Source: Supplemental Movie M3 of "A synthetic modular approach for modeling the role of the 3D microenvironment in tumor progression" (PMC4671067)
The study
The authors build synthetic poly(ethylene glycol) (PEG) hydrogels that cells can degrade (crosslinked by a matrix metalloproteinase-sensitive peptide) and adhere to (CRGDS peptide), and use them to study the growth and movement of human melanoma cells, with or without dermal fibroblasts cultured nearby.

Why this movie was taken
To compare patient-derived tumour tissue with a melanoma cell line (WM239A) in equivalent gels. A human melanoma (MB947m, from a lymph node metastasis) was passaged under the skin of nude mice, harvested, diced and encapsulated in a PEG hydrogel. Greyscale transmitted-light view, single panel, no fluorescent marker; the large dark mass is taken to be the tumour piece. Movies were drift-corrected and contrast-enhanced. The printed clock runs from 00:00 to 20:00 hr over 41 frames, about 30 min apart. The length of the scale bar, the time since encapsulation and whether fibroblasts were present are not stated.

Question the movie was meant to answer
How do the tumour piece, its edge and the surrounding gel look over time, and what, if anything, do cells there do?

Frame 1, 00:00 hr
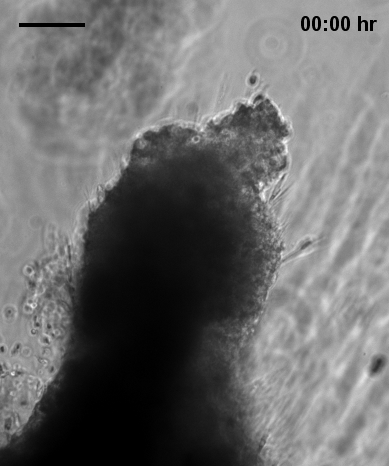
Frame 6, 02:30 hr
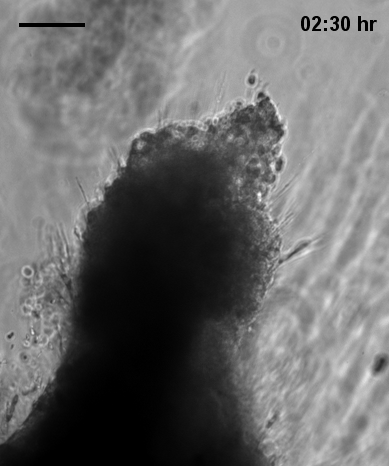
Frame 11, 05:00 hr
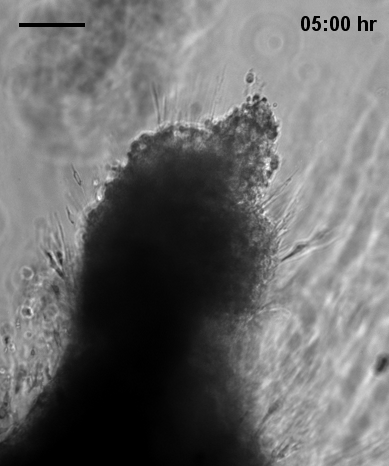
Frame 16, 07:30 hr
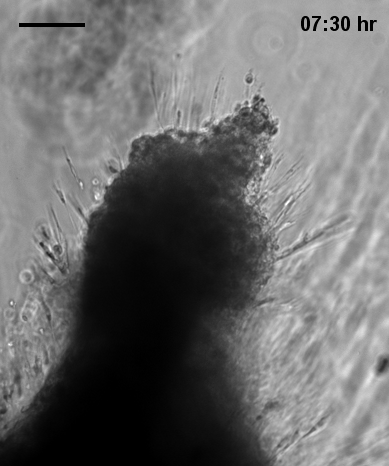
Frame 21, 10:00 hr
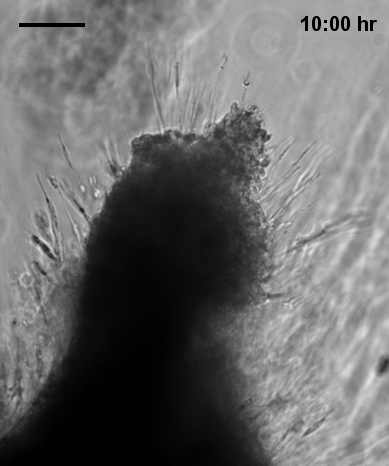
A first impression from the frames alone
Different parts of the gel appear to move in different directions. Seen: the mote and blurred bands beyond the spindle-cell flank shift away from the tissue. The bands change from fairly straight diagonals to arcs that partly wrap the outgrowth, clearest after about 15:00. The tethered cell instead shifts toward the retracting lobe. A bright round cell on the opposite flank, visible from about 05:30, barely moves. Uniform residual drift would move all of these alike. Inference: the gel may be pulled inward near the contracting lobe while it is pushed outward, or swells, farther away. Cutting crosslinks in a PEG network normally increases swelling, so the outward shift could be an indirect sign of proteolysis that the notes call unseen. The features lie at different depths, so rotation, tilt or a slow focus change could mimic part of this.

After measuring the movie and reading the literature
Drifting speck is probably dust, not gel
The dark speck that seems to drift outward through the gel is probably dust on the microscope, since a matching one sits in another gel's movie, and for the first ten hours most of the blurred bands drift with it, so their outward shift mainly shows how far drift correction moved each picture.

What cannot be tested comes first. Raw frames, a blank field, in-gel beads, non-degradable gel and inhibitors are not available, so neither dust nor swelling can be proved. This is one movie of one tumour piece.

The question is whether gel is pulled in near a contracting tumour lobe and pushed out farther away. The different motions exist. In the published frame the mote moves (+7.5,0) px by 10 h and about (+12,+6) by 20 h, at 0.79 um/px. The tethered cell moves (-11.5,+3.6) px with the lobe. The round cell is not static; it shifts about 7 px and defocuses. The bands' change to arcs was not confirmed: 3 of 5 windows turn one way, 2 the other.

The marker of the outward push is doubtful. Movie M1, a cell-line gel, has a dark oblong of the same size in nearly the same part of the picture, and it is the best match in 26 of 26 frames. It does not change for 75 h while clusters grow. M4 and M5 show blurred dark shadows at lower right. Since the movies were corrected with StackReg, dust in the light path would slide just like this. That the mote is dust is an inference, about 80% with the rest of the reading.

If so, the mote gauges the correction. Band windows lie within 2 px of its displacement in 16 of 19 cases at 5 h and 11 of 14 at 10 h, against 0 of 10 and 0 of 7 on the second blurred mass. Bands are then nearly still, and the second mass moves about 4 px the other way. Agreement is poorer later: 6 of 11 at 15 h and 1 of 3 at 20 h, as cells enter the windows.

Several results go against this reading. The M1 object differs in tilt by 4-10 degrees. One M1 cluster moves much like the M1 mote, at a weak match. A tiny speck and a faint ring here move opposite to the mote. Upper bands lag by about 2 px. Rigid and affine fits leave residuals, so some true motion, or projection of different depths, remains. Depth effects are supported by two rings separating from one place, and features in M1 also diverge without a tumour piece.

The paper shows invasion, not gel motion; Figure S2 crops this region out. Inward matrix motion near spheroids is known in collagen and BME. Local pull by the lobe is possible and unproved; swelling or proteolysis is not supported. I file it as an artefact.

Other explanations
1. Swelling or proteolytic loosening pushes gel outward, about 4%. For: degradable crosslinker; outward shift in the published frame. Against: 16/19 and 11/14 band windows track the mote, which looks like dust. Not tested: swelling, MMP activity.
2. Real inward gel strain from lobe contraction, in addition to the artefact, about 25% (not exclusive). For: tethered cell (1 of 1) moves with the lobe; motion between second mass and bands survives rigid and affine fits. Against: tethered cell is attached to tissue; no in-focus gel marker.
3. Depth projection, tilt or slow focus change as contributor, about 60%. For: two faint rings nearly at one xy place separate by frame 21, one going left and one right; the round cell defocuses. In M1, with no tumour piece, features also move in different directions: edge (+20.3,-7.0), top (-6.6,-2.2) px between frames 4 and 26. Against: M1 clusters grow and a collagen border is present, so M1 is an imperfect control. Mote sharpness is constant, but that does not test sample focus if the mote is dust.
4. Purely rigid residual drift, rejected alone: 3.4 px rms left at frame 21.
5. Mote is debris in this gel and merely resembles the M1 object, about 10%. For: tilt and contrast differ somewhat; single mote. Against: size, place, 26/26 frames.

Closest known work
Nearest opened: PMC13768457 (passages): landmarks in matrix move inward toward MDA-MB-231 spheroids at about 2-3 um/h during protrusion. Same: matrix marks followed around an invading tumour mass. Differs: BME/collagen, true matrix landmarks, no outward motion.
PMC7192581 (opened, passages): spheroids contract collagen; mean tile offset subtracted for stage drift. Differs in matrix and method of drift removal.
PMC11069407 (opened, passages): spheroid expands while bead-labelled collagen moves inward; opposed tissue/gel motion is known, in the opposite sense to the claim.
PMC4671067 (source, opened): invasion only.
PMC11355451 (search abstract only): frame alignment for stage drift.
Left as new: nothing biological shown. Two searches returned no obvious PEG-gel report of pull near and push far, but this movie does not establish that pattern either.

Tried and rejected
Whole-field optical flow: unreliable in black tissue and among growing cells. Chained mote tracking failed at the edge and its centroid was biased by truncation; replaced by a partial template. A tiny speck near (364,354) moved about (-2,-3) px by frame 11, opposite to the mote, then was lost; if it were also camera dust it would speak against the mote as gauge, but its nature is unknown. The large faint ring also moved left, about (-3,-2.5) px by frame 21, unlike the mote. High-frequency fixed-pattern correlation inconclusive. Automatic M4/M5 minima were caught by labels and cells, redone locally. Chained M1 cluster tracks replaced by direct matches. Window R440 departed by (+2.8,-5.5) px from the mote at frame 21 by chained tracking, whereas direct matching nearby gave (+8.2,-0.9) and (+9.1,+1.0) absolute, within about 2 px of it; chained values near growing cells are not trusted.

